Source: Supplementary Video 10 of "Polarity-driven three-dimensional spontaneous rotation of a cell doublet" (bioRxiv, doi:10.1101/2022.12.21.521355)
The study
The authors embed MDCK II cells (a dog kidney epithelial line) in a thin layer of Matrigel, a 3D extracellular matrix gel, close to the coverslip. They film doublets, meaning two cells adhering to each other, and use live imaging, mechanical perturbations and simulations to study how forces inside the cells relate to the movement and shape of the pair.

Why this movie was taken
It is one of the perturbation experiments. A laser is aimed at two opposite spots of myosin signal in one doublet, at time 0. The cells express MRLC-GFP (grey), a fluorescent myosin regulatory light chain that shows where myosin is; brighter means more myosin signal. No other marker is shown, so the contact between the two cells is not separately labelled. Single panel. The printed clock runs from -10 to 18, about 2 per frame over 15 frames; the unit is not printed but is most likely minutes. Scale bar 5 µm. The text does not say whether frames are single sections or projections.

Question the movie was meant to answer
How do the myosin signal, the shape and any movement of the doublet compare before and after the laser ablation?

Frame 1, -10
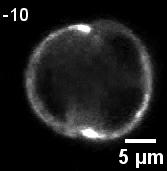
Two MDCK cells stuck together form a nearly round pair about 20 µm across, each wrapped in an actomyosin cortex, the contractile layer under the membrane that sets surface tension and shape. MRLC-GFP reports the regulatory light chain of myosin II, so it shows where motors gather but does not measure force directly. In other work, epithelial doublets in Matrigel often rotate persistently, with cadherin contacts holding the cells together and integrins gripping the matrix. An uneven distribution of myosin could drive this by pulling each cell's cortex in opposite directions around the pair.

Before ablation, myosin is strongly polarised: two intense clusters sit at opposite edges of the doublet, while the rest of the outer cortex carries a thinner, weaker layer and the interior is dim. The unlabelled contact probably runs between the clusters. One cluster is continuous with the left cell's cortex and stops abruptly near the junction; the other trails into the right cell's cortex, suggesting one cluster per cell, arranged head to tail. A weaker patch lies farther along the right cell's cortex, so myosin is not confined to the two poles. Removing the clusters will test whether they sustain movement and shape; a single frame cannot yet show whether the pair is rotating.

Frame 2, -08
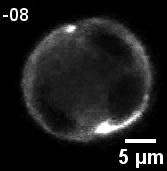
The doublet appears to be rotating already: both myosin clusters have moved anticlockwise around the pair by roughly 15°, or about 2 µm, and remain nearly opposite. The shared direction favours turning of the whole pair over independent cortical drift, although the unlabelled contact leaves that unproven.

If each cluster belongs to the cell I assigned it to, it sits at that cell's trailing end, beside the contact. The outline is now less round: the lower cluster lies in a shallow indentation while the neighbouring cell's edge bulges just past it, giving a slightly yin-yang form. Contractile rears pulling inward as the partner's front extends would probably produce this.

The lower cluster has enlarged and now joins the weaker patch along the cortex, while the upper one has shrunk. That patch barely moved, so the cortex may not turn as one rigid shell. Recruitment, cortical flow or a focus shift could each explain the imbalance.

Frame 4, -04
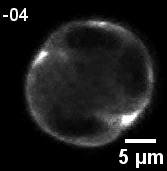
The doublet keeps turning anticlockwise as a coupled unit. The upper myosin cluster travels roughly 45° around the pair and the lower about 25-30°, and both keep their positions at the cells' presumed rears. The interior pattern of dim and brighter regions turns by about 33°, between the two cluster values, which strengthens whole-pair rotation over cortical drift alone. The unequal cluster speeds suggest some deformation or cortical remodelling on top of that turn.

The lower notch has deepened, with the neighbouring cell's front bulging past it, and the edge beside the upper cluster looks flatter. This makes the yin-yang form clearer and fits contractile rears paired with advancing fronts, although it doesn't show which drives the turn.

Myosin is also redistributing: the lower cluster loses its long cortical tail and the weaker patch beyond it fades, so that enlargement was transient. The upper cluster lengthens along its cortex. A new, smaller patch appears on the other cell's outer cortex, so the polarity is persistent but not exclusive to two sites. Cortical flow, local exchange or focus could contribute.

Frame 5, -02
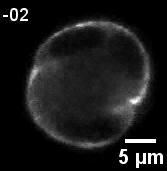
The doublet keeps turning anticlockwise, now almost as a solid body: both myosin clusters, the small patch on the upper cell's outer cortex and the dark interior regions all advance by about 20°. Such agreement makes cortical flow alone unlikely. The earlier sign that the cortex slips relative to the pair does not hold over this interval. The pace, about 10° per clock unit, is close to that of the preceding interval, so rotation is steady before the laser.

Both clusters stay at the presumed cell rears but become smaller and dimmer, through myosin turnover or a focus shift. Rotation has not visibly slowed, so speed does not simply follow instantaneous cluster brightness. This dimming belongs to the pre-ablation baseline.

The notch beside the lower cluster is now a sharp step, with the neighbour's front bulging beyond it. Faint myosin bands reach inward from both clusters, probably near the ends of the unlabelled contact, supporting the head-to-tail arrangement.

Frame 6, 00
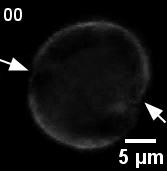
The laser has removed the two strong myosin clusters at the presumed cell rears, abolishing the polarised pattern in MRLC-GFP. At both targeted sites the cortical signal is almost gone, while the cortex between them persists as a thin, fairly even layer. The loss could mean a destroyed actomyosin network, bleached GFP, or both. Untargeted cortex and cytoplasm also dim, so bleaching or altered imaging probably contributes, and overall brightness can't be read as contractility.

The doublet stays intact, without an obvious bleb or collapse. Beside the lower target, the neighbouring cell's faint edge sits slightly farther out and the step is softer, perhaps because the inward-pulling rear has relaxed; the weak signal makes this tentative.

The myosin band reaching inward near that site survives almost in place rather than advancing another 20°. This suggests rotation has slowed or paused, but one interval with few remaining landmarks can't establish it.

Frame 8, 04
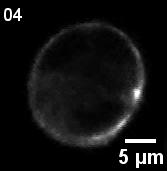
The doublet is rebuilding myosin unevenly, and its rotation has slowed sharply without stopping at once. Beside the lower target, a compact MRLC-GFP cluster reappears within two clock units and then brightens almost in place. The cell interior turns only about 13° over the whole interval, against nearly 40° at the earlier pace, and most of that comes before clock 02. This strengthens the tentative slowing at clock 00. At the opposite target only a faint patch returns, then blends into the cortex, so the two-pole pattern is not restored.

Between clock 02 and 04 the neighbouring cell also accumulates myosin along a long arc, about 7 µm, of its presumed front. That edge draws in by 1-2 µm and flattens, erasing the bulge and most of the yin-yang form; a shift of the pair by about 0.5 µm accounts for part of this. Contraction there would probably oppose its advance.

Recruitment of unbleached myosin to damaged cortex could explain the cluster and perhaps the arc, but this response is not universal: laser-wounded HeLa cells gather actin without extra myosin II (PMC6636100). Ordinary cortical turnover is an alternative, and focus may contribute. Myosin's return without the former speed suggests that its arrangement matters more than its amount.

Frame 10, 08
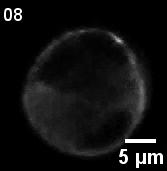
The doublet has not yet held a stable myosin polarity after ablation, and what was left of its rotation now stops. By clock 06 MRLC-GFP concentrates near both ends of the presumed contact, but both clusters appear to lie on the upper cell: one at its original rear, the other at its former front. Such an arrangement would tend to cancel rather than reproduce the head-to-tail pull. By clock 08 both have faded, leaving a small patch on that cell's outer cortex.

The interior turns by perhaps 10° up to clock 06, and the lower cell's dark interior shifts toward the rebuilt cluster's former site. From 06 to 08 it does not turn measurably, whereas the pre-ablation pace would have carried it nearly 20°. The dim bands that probably mark the contact's ends hold their orientation too. The pair therefore slows in steps and comes to rest while myosin is misplaced and then dispersed.

The lower cell's myosin arc disperses and its front briefly bulges again, consistent with local relaxation, before the pair rounds up. Rapid turnover would explain these short-lived patches; focus changes may contribute, as the pair also shifts by about 1 µm.

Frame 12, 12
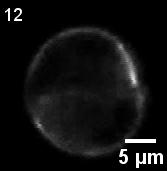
The doublet is re-forming its head-to-tail myosin polarity, and the first hint of renewed turning comes with it. Until clock 10 MRLC-GFP stays weak and the contact hardly moves. By clock 12 the upper cell has built a strong band along its cortex, ending abruptly near the contact at its original rear. The lower cell gains a smaller cluster almost opposite, toward its own former rear.

Where the upper cell's band forms, the cortex flattens and the lower cell's front bulges just past it, so part of the yin-yang form returns, as expected if the band is contractile. Over the same interval the presumed contact tilts anticlockwise by roughly 10-15° and the interiors of both cells shift the same way by a similar angle.

The speed of the build-up favours local recruitment, perhaps with flow from the earlier outer patches; focus may contribute. Polarity and turning reappear within the same interval, so their order cannot be read here. One interval cannot establish sustained rotation, or whether polarity drives it.

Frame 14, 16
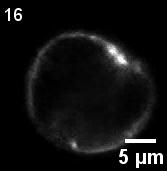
The doublet has resumed anticlockwise rotation, now that its head-to-tail myosin polarity is back. From clock 12 to 16 the upper cell's MRLC-GFP cluster moves about 27° around the pair and the lower cell's about 36°, while they stay nearly opposite, and the interiors of both cells turn by about 27°. That is roughly 7° per clock unit, about three-quarters of the pre-ablation pace, and it continues through both intervals, so the earlier hint of turning holds up.

The upper cell's band condenses into a brighter, thicker cluster at its rear. The lower cell's cluster first strengthens, then shrinks to a small spot, yet the pair keeps turning, so equal myosin at both rears seems unnecessary, unless focus explains the difference. The lower cell's front bulges clearly beyond the upper rear, and the upper cell's front shows a weaker step past the lower one, so the yin-yang form returns unequally.

A weaker patch appears on the lower cell's outer cortex by clock 14 and stays put to 16, so cortical myosin is probably being exchanged or flowing during rotation. The sequence of polarity loss, slowing, repolarisation and turning supports myosin polarity as the driver, though general recovery from laser damage could also contribute.

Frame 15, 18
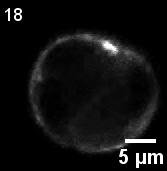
The doublet continues turning anticlockwise, but its myosin polarity has become one-sided. The interiors of both cells turn by about 16-18°, so the two still move together at close to the pre-ablation pace. The upper cell's rear cluster advances by a similar angle, and the lower cell's front follows close behind it. At the opposite junction the lower cell's small rear cluster has vanished, leaving only a faint step.

The upper cluster shortens from about 5 to 3 µm while staying intense, as expected if the actomyosin there is contracting or losing myosin by turnover. Its total signal falls by roughly a quarter, so contraction alone would not explain the change, although a focus shift could. The lower cell's outer patch, static before, now moves slightly with the pair, though a shift of about 0.6 µm contributes.

Overall, the pair turned, slowed and then stopped after ablation, and resumed turning as polarity returned. Without a control ablation away from the clusters, general laser damage remains possible.

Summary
Two MDCK cells held together behave as one turning unit, each concentrating myosin II at a cortical site beside its partner. From clock -10 to -02, two MRLC-GFP clusters sat nearly opposite, probably one at each cell's rear. The pair turned anticlockwise at about 9° per clock unit and became yin-yang shaped, with rears drawn in and fronts bulging. Head-to-tail contraction would probably produce a net turning force if the cells also grip the matrix.

Ablation at 00 removed both clusters without breaking up the pair. Myosin returned by 02-04, but unevenly, including along one cell's presumed front, which flattened. Rotation slowed to about a third of its earlier pace up to 06, then stopped until 10, while clusters formed and dispersed. By 12 the head-to-tail pattern had re-formed and turning began again. It continued to 16 at about 7° per unit, with the yin-yang shape partly restored. At 18 one strong cluster remained and both cells still turned, while the other cluster had vanished.

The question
The movie answers it clearly as a description, and only partly as to cause. Before ablation (-10 to -02), two strong opposite clusters accompany steady rotation and an increasingly yin-yang outline. After ablation the clusters are lost or misplaced, rotation slows (00 to 06) and stops (06 to 10), and the pair is roundest at 08-10. From 12 to 16, polarity, shape and rotation return together at about three-quarters of the earlier speed. This order fits polarised myosin driving rotation. It remains one doublet with no off-target ablation shown, so general laser damage could explain the arrest. Lost MRLC-GFP may be bleaching as well as destroyed myosin: untargeted cortex and cytoplasm dropped by about half at 00 and stayed low. The contact is unlabelled, so cell assignments are inferred. If the clock is in minutes, this pair turns about three times faster than the roughly 180° per hour the study reports on average, so the unit or this doublet may be unusual.

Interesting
First, rotation resumed in its original direction, with clusters at the presumed original rears (12-16). The cells may keep a polarity memory outside the ablated myosin, perhaps in front protrusions, adhesions or the contact. The slow turning that outlasted the clusters until 06 may also have helped. The shared direction is clear, but memory is a guess, since one case could be chance. Many ablations, with Rac activity, paxillin and E-cadherin imaged, would test it.

Second, myosin returned by 02-04 while rotation was still dying away, so placement may matter more than amount. I am moderately confident, because brightness is not force. The study's own local Rho activation is captioned as shifting rotation toward translation, which fits. Placing myosin optogenetically at both rears, one rear, or both ends of one cell, with rotation measured each time, would test it further.

Third, the clusters were often unequal, and at 18 one vanished while both cells kept turning. One contractile rear may briefly sustain turning, or persistence of the polarity machinery may carry it. Confidence is low because focus could hide a cluster. Ablating a single cluster during volumetric imaging with a membrane marker would test this.

